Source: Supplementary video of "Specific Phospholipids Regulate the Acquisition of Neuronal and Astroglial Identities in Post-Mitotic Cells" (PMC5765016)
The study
The authors dissociate neurospheres grown from the cortex (dorsal telencephalon) of embryonic day 13 C57/BL6 mice, plate the cells on poly-D-lysine without growth factors so that they differentiate, and test whether adding liposomes of phosphatidylcholine or phosphatidylethanolamine changes which cell types appear.

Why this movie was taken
It illustrates how individual cells were followed. Live cells were filmed in bright field (grey, no fluorescent reporter), one image every 10 min for up to 3 days; the interval between the frames of this file is not stated. Single panel; no clock or scale bar is visible in the frames supplied. Green, red and blue arrows in the first frame mark three cells chosen for tracking. The last frame is a fluorescence image, apparently the staining done after filming, for MAP2 (neuronal marker) or GFAP (astroglial marker); which one is not labelled. The treatment (control or lipid) is not stated.

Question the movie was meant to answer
What does each marked cell do during filming, does it divide, and which marker does it or its progeny carry at the end?

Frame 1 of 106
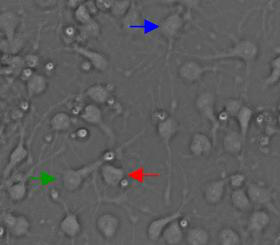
These are neural progenitors from the embryonic mouse cortex, taken out of the growth factors that kept them dividing as neurospheres and attached to poly-D-lysine. Without EGF and FGF2, the usual neurosphere mitogens, such progenitors are known to leave the cell cycle over days, some after a last division or two, and become neurons, which build their dendrites with MAP2, or astroglia, which fill with GFAP filaments. The study asks whether membrane phospholipids shift that choice; following single cells can show whether a change comes from cells adopting a fate, dividing or dying.

The culture has already attached and begun to polarise: many somata carry one or two tapering processes, and thin neurites cross the spaces between them, while others remain round with no clear process. Of the three tracked cells, one sends a thick process past its compact neighbour, the second tracked cell, which shows no obvious long extension. The third, some distance away, has a pale soma and a slender process. None is rounded up for mitosis. The small, highly refractile bodies are probably dead cells or fragments, common after dissociation. Shape alone cannot assign fate here, because progenitors, young neurons and immature glia can all be bipolar.

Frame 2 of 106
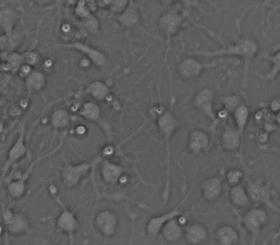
The progenitors are remodelling their shape rather than dividing. The first tracked cell changes most: its rounded soma becomes a broader wedge drawn out along the base of its thick process. Its compact neighbour, the second tracked cell, now tapers slightly toward that process but still has no clear long extension. The third keeps a rounded soma and slender process. Away from them, a spindle-shaped cell lengthens its leading process while its soma barely moves, after allowing for a small shift of the whole field.

Advance of the tip ahead of the soma is what a growth cone would produce, with actin-driven protrusion at the front and microtubules extending behind it. Such a process may become a neurite or guide later soma movement. Those mechanisms are inferred, and neither change identifies the cell as neuronal or glial. All three tracked cells remain attached, with no mitotic rounding or sign of death.

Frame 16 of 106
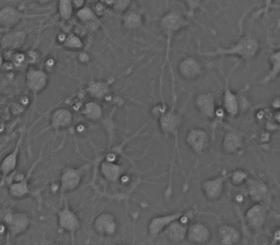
The culture is spending this interval on movement and process remodelling, with no clear division. The spindle-shaped cell noted earlier stays stretched for most of it, then late on is replaced by a compact wedge near its leading end, most simply because its soma jumped forward and its rear retracted. That supports the idea that the leading process guides the soma. Migrating neurons elsewhere move in such jumps, but this does not prove neuronal fate. Another bipolar cell slips past paler neighbours, loses its original process and ends with one pointing the opposite way, so polarity is still reversible.

The first tracked cell draws in its wedge and rounds its soma, leaving a thinner process; it stays flat and attached, unlike a mitotic cell. The second remains compact among fine neurites of uncertain origin, and the third keeps its slender process, which forks below the soma. Among untracked cells, one soma pales and turns granular in place over a few frames, then leaves a refractile body where it lay. It did not move away, so it probably died, although no death marker confirms this.

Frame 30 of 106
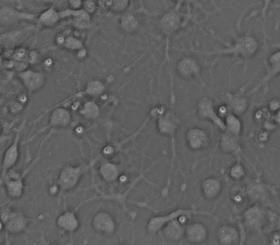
The cells are still migrating and re-sorting their processes, with no clear division. The bipolar cell that had recently turned its process around reverses course again: it shortens that process, becomes compact, then shifts its soma quickly the opposite way. Before this jump, a pale neighbour had already extended a thick process in the same direction, and the mover ends beside its tip. It may have used that process as a track, though contact alone does not show guidance. A brief squeeze by actomyosin at the rear could drive such a jump.

Elsewhere, a neurite between somata spreads into several branches, as microtubules entering side protrusions would allow. Other cells withdraw: one round soma loses its lower process and forms a broad corner on the other side, and another draws in its taper and becomes compact. Compaction could precede mitosis, but no daughters appear. Growth and retraction together suggest these cells are still exploring, with fate unreadable from shape.

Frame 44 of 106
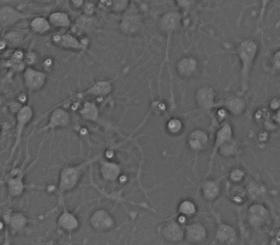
One progenitor or young neuron probably dies here, while others keep migrating. A pale cell near the centre of the field first loses its long process and becomes irregular, then quickly turns compact and refractile. Loss of adhesion before mitosis could begin this way, but the soma stays small and round with no daughters, so apoptosis, with caspases dismantling the cytoskeleton, is more likely.

Two elongated cells move their somata abruptly after long pauses: one collapses into a compact body along its leading process and so leaves the two flat neighbours it had lain against, and the spindle-shaped cell at the edge advances in two steps, ending with a tapering process behind it. This fits saltatory movement driven by actomyosin and microtubules. Elsewhere a cell grows a new process before withdrawing its old one. The pale neighbour's supposed track also retracts, and the mover beside it then extends its own process, so any guidance was temporary.

Two compact somata now lie where one was joined to a thick process. They were separate cells already: the second draws its soma along that process within a frame or two and settles against the first, so this is migration rather than division.

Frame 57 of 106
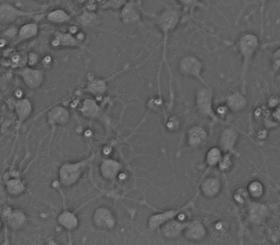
Cell death now adds to migration. The refractile cell noted earlier stays round for most of the interval, then shrinks to a dim remnant with no daughters, which supports death over mitosis; apoptotic cells in culture often end by losing membrane integrity. A large, pale, flat cell turns granular and is soon replaced by a small refractile body, probably another death. A further cell compacts from a pale shape and becomes refractile, perhaps starting the same course, though mitotic rounding is still possible. Losses like these could shift the neuron-to-glia ratio without changing fate choice.

Among survivors, the compact cell that had left its two flat neighbours climbs quickly back over them, pauses, then stretches a process back the way it came, toward a neurite descending from another cell. So it is shuttling along one line rather than migrating steadily. A round soma, which had already put out and lost processes, extends one to a neighbour, withdraws it, then sends another in a different direction, so it tries polarity repeatedly without fixing it. The first tracked cell and its compact neighbour remain attached and undivided.

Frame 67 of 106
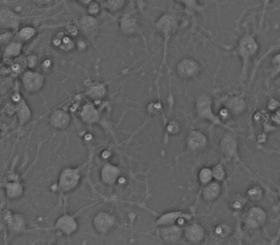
Death and repositioning continue together. The refractile cell whose fate was left open stays round for most of the interval, then late on collapses to a dim remnant with no daughters, so death now fits better than mitosis. A second, flat cell among the debris contracts into a bright compact body within a frame or two, then is replaced by small refractile bodies; this resembles apoptotic blebbing and fragmentation, though no caspase marker confirms it.

The survivors are still motile. The mover that had extended its own process beside the pale neighbour draws its soma into that process quickly and settles against a flat cell, as actomyosin pulling the nucleus forward would do. The elongated cell lying on two flat neighbours, which had stretched a process back, pauses, then shifts its soma into that process only at the end. Two other somata lose processes and round up, staying flat and pale.

The third tracked cell now extends its forked process: below the debris where one arm had seemed to stop, a new segment appears late on and passes the remnant of the dead cell. I see no clear division, and polarity still does not reveal fate.

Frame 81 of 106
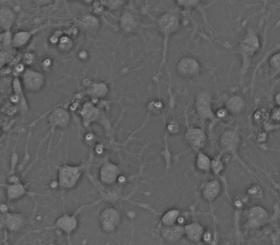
The surviving cells are still migrating and rebuilding their processes, and one motile cell reverses course. The elongated cell resting on two flat neighbours quickly pulls into a compact body and moves away from them, its second departure. It then pauses with a tapered process pointing back toward them, and returns more gradually along that line, flattening as it settles. The trailing process probably became the leading one, with actomyosin contraction and microtubules moving the soma. Its recovery shows that a compact, bright shape can be a brief migratory state, so compaction alone does not mean mitosis or death.

Nearby, a cluster of three compact cells loosens. One lengthens late and shifts toward a flat neighbour, with a tapered end reaching it. Its granular partner stays in contact as a neurite beside it becomes thicker and clearer, and the third gains a thin process on the far side. Near the centre, the third tracked cell's forked process keeps growing: the arm that passed the dead cell's remnant becomes a long neurite, and its swollen tip advances by more than one soma width with pauses, as a growth cone would. I see no clear division.

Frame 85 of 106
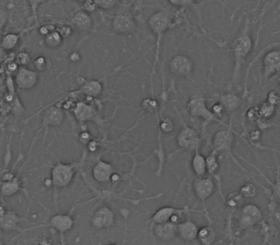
The surviving cells keep their places for the most part and rebuild their processes. The clearest change is a growing process that switches direction. A branch radiating from a flattened region near the centre first points toward the compact cell resting on its two flat neighbours. Its tip then forks, and a slender arm lengthens away from that cell while the original course fades. Growth cones elsewhere turn this way, with microtubules stabilised in one arm and the other withdrawn, though neither the cue nor the neuronal identity is known here.

The swollen tip of the long neurite advances a little further. The compact cell on its neighbours flattens and broadens a taper on its far side, and the one that had lengthened in the cluster becomes more spindle-shaped, still reaching its flat neighbour. Beside the debris, one cell gains a taper in line with a long thin neurite, as the cell below rounds up and loses its lower extension. I see no clear division or new death.

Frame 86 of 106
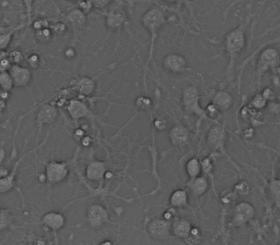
The compact cell on its two flat neighbours has left them again, its soma now shifted toward the nearby cluster, in the direction of the taper it had broadened. The neighbours stay behind, and no second soma suggests division. This supports the taper acting as a leading process, into which actomyosin and microtubules probably moved the nucleus. So many cells change together, along with a shift of the field, that this step may span a longer gap; its speed cannot be judged.

Near the centre, the long neurite with the swollen tip has advanced and curved to meet the branch that had recently switched direction. Adhesion molecules could hold the two together, but contact does not show a synapse.

In the cluster, the spindle-shaped cell largely loses its upper process and becomes more oval, while the cell below loses its lower taper and broadens sideways. Elsewhere, a compact cell near the edge stretches a long process, so survivors can still repolarise late.

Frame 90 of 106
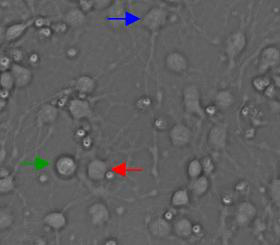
One of the paired tracked cells, apparently the first, is probably entering mitosis, the first convincing candidate here. Its flat, angular, granular soma becomes smooth and sharply bounded, then quickly turns into a bright sphere with a thick dark rim. Cells round up for division by dismantling adhesions while cortical actomyosin and osmotic pressure stiffen them, making room for a spindle. It keeps a large, unbroken outline, without the blebs or fragments of the dying cells, so mitosis fits better than apoptosis. Chromosomes cannot be resolved and no daughters have appeared, so death remains possible. If it divides, some progenitors still cycle this long after growth factor withdrawal.

Its neighbour and the third tracked cell stay flat, the latter keeping its slender process. At the edge, a spindle-shaped cell moves its soma inward along its leading process toward the debris. The long neurite and the branch it had met no longer clearly join, so that contact was probably brief.

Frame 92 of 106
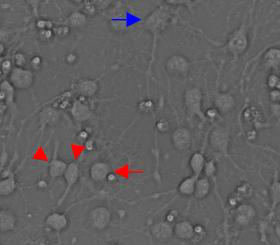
The first tracked cell divides, which settles the earlier doubt in favour of mitosis. The bright sphere splits into two bright daughters of similar size pressed side by side, as a contractile actomyosin ring would leave them; final abscission cannot be resolved. Both then lose their high contrast as they flatten and re-adhere. One becomes rounded with a thin process, the other spindle-shaped with a longer taper pointing the opposite way. So at least this cell stayed proliferative long after losing its growth factors. Similar size and different shapes do not tell whether the daughters share a fate; the final stain may.

The second tracked cell stays round and undivided. The third keeps its soma and slender process, and a clearer neurite now runs between it and a distant cell. Four compact cells in the cluster draw together, some tapering toward each other; the newest of them is the motile cell that had left its two flat neighbours. The last step probably spans a longer gap, since much of the field changes at once, so the speed of respreading cannot be judged.

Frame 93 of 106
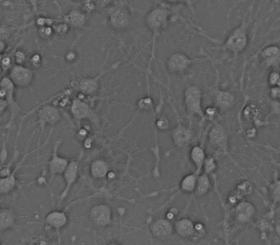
The two daughters are respreading and polarising separately. One, rounded before, now has angular shoulders and a broad base feeding its short upper process, as actin-driven spreading and microtubules entering that process would produce. Its sister keeps its spindle shape and long taper, and a fine process now shows at its opposite pole, although an annotation could have hidden that one before. They still lie side by side, so neither has migrated away, and their shapes do not yet reveal fate. The daughters had been marked to match the round, unchanged neighbour rather than their mother. That neighbour was a separate cell from the start and only one division has been seen, so the marks more likely group cells by outcome than by this division, though an earlier shared ancestor is possible.

The third tracked cell has a clear, rounded soma and the same slender process. Nearer the debris, a cell's neurite looks thicker with a swollen tip, probably a growth cone. I see no new division or death.

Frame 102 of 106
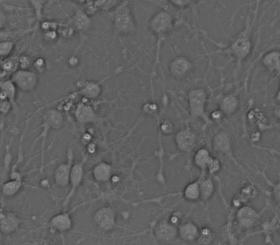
The two daughters stay together and begin to look more alike. The one with angular shoulders draws them in gradually, becoming an oval pressed along its spindle-shaped sister, while each keeps a thin process. So that broad spreading was temporary, and neither daughter yet shows a fate by shape. The second tracked cell stays round and undivided. The third keeps its slender process, now from a more angular soma.

The cluster re-sorts its polarity. Its upper cell holds a clear upper process for most of the interval, then loses it and rounds up late, ending against its granular partner while still linked to the cells below. Actin and microtubule disassembly probably withdrew the process. The compact cell below loses its taper toward that upper cell; on its opposite side it now meets a clearer, almost continuous neurite from the branching region. That neurite may be its own or a contact from another cell. I see no new division or clear death.

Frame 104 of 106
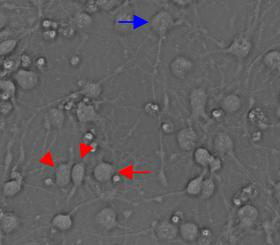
The two daughters are still reshaping without separating. The spindle-shaped one quickly draws in its thin upper process and becomes a smooth oval with a single clear lower process. Its sister stays oval and keeps a thin upper one, so the pair now looks close to unipolar, pointing opposite ways. Microtubule loss and actin-driven retraction could remove the weaker process while the other is stabilised. Young neurons and glia can both pass through such shapes, so fate remains open.

The round neighbour briefly becomes more angular, then rounds again without dividing. The third tracked cell keeps its slender process; its soma is less distinct only beside the overlaid arrow.

In the cluster, the lower compact cell rapidly regains a taper toward the upper pair while still in line with the long neurite on its other side. Its earlier loss of that taper was therefore reversible. Near the centre, the long neurite's swollen tip becomes narrower, as a remodelling growth cone might. I see no new division or clear death.

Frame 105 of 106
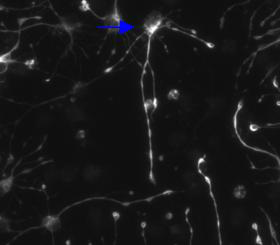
The third tracked cell has differentiated without visibly dividing: after fixation and staining, its soma and branched processes carry the marker shown, strongest where the processes leave the cell body. If this is MAP2 it became a neuron, with the protein bundling microtubules; if GFAP, an astroglial cell building intermediate filaments. The long, beaded, swollen-tipped processes do not settle which. These arbors were largely present in the live frames, so the stain reveals rather than adds them.

The two daughters and their round neighbour lie in nearly dark territory, allowing for a small field shift, so they lack clear signal here. They may express the other marker or neither yet, so division and this fate went separate ways at least among the tracked cells.

The stain bears out that the central swollen-tipped neurite is the third cell's own: one arm of its fork runs on past the debris and the dead cell's remnant, while the other ends in a swelling beside them. It also shows that the neurite meeting the cluster's lower cell belongs to a distant compact cell. A second labelled process reaches the cluster from outside and ends in a bulb at the granular partner, whereas the cluster's own cells are largely unlabelled, so labelled processes contact cells of another or no marked fate.

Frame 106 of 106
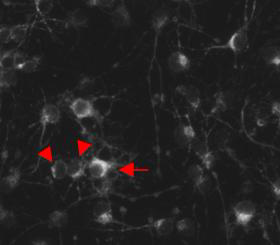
The two daughters have taken a different path from the third tracked cell: this is the second stain of the same fixed field, and they and their round neighbour carry the marker missing from them in the first. Signal fills the cytoplasm around dark nuclei, strongest as a crescent in the neighbour and about a third as strong in the daughters. Many other flat, pale somata carry it too. The third cell and its forked process remain faintly visible at about a fifth of their first signal, and other brightly labelled processes fade by nearly the same factor, so spectral bleed-through explains this better than true co-expression.

The panels are unlabelled, so naming the markers is a guess. MAP2 is known to concentrate in cell bodies and dendrites (PMC13571933), which favours MAP2 here and GFAP in the first stain, where long processes dominate. But filaments gathered beside the nucleus of an immature astroglial cell could give these crescents, and a young neuron could carry MAP2 along its long processes. On the first reading one progenitor made a late, symmetric division into two neurons while the third became astroglial; on the second the fates swap. Either way, the third cell and the round neighbour took different markers without visibly dividing, consistent with fate adoption rather than selective proliferation in these cells.

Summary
Progenitors attached without growth factors decide whether to keep cycling, differentiate or die while remodelling actin and microtubules. The file's frame interval is unstated, and two steps (frames 85–86 and 91–92) probably skip more time, so I give times as frames.

In frames 1–44 most tracked shape changes were reversible: cells grew, withdrew and reversed processes, and some somata jumped along leading processes, probably pulled by actomyosin. The third tracked cell was an exception, keeping a slender process already forked in the first frames. Several cells probably died, one by frame 13 and four more between frames 31 and 67, becoming granular or refractile and shrinking or fragmenting without daughters. Survivors kept moving, and from about frame 66 one arm of the third cell's process grew past a dead cell's remnant, its tip advancing about two soma widths by frame 84.

The first tracked cell rounded by frame 89 and had split by 91, so it still cycled late. Its daughters respread and stayed together through 104. Stains of the same field then separated the tracked cells: the third carried one marker (105), while the second and both daughters carried the other (106).

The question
The movie answers this partly. The first tracked cell divided (frames 89–91), and both daughters carry the marker in frame 106, at about a third of their neighbour's strength. The second cell stayed compact and visibly undivided, and carries that marker strongly. The third never visibly divided; it carries the frame 105 marker, and its faint trace in 106 is about what bleed-through would give.

Which marker is MAP2 remains unlabelled. Signal in cell bodies favours MAP2 for frame 106, but only loosely: a crescent beside the nucleus also fits GFAP in immature astroglia, and long processes bright at their base also fit MAP2. Two fates are therefore clear, their names are not, and no lipid effect can be judged.

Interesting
1. The third cell's forked process persisted from the first frames and one arm later lengthened, while a nearby round soma put out and lost processes at least three times. A stable process may reflect early commitment, before the marker was stained. The persistence is clear, its predictive value a guess from one cell. Test: score process lifetime blind to the final stain in many cells, with live microtubule and fate reporters.

2. The two daughters stained alike but more weakly than the undivided neighbour. Recent division may delay marker build-up, with both sharing one fate. I am fairly sure of the shared signal, less of the delay, since focus or cell thickness may contribute. Test: relate stain intensity to time since division, adding EdU and Ki67.

3. One motile cell shuttled over the same two flat neighbours: it left at frames 38–40, returned at 45–49, left again at 67–70, returned over 74–84 and left a third time by 86, then joined a nearby cluster by 92. Its trailing process apparently became the leading one at the second return. Neighbours or neurites might serve as temporary tracks. The movement is clear, guidance uncertain. Test: compare paths on sparse and dense cultures, with myosin II inhibition or adhesion-blocking antibodies.

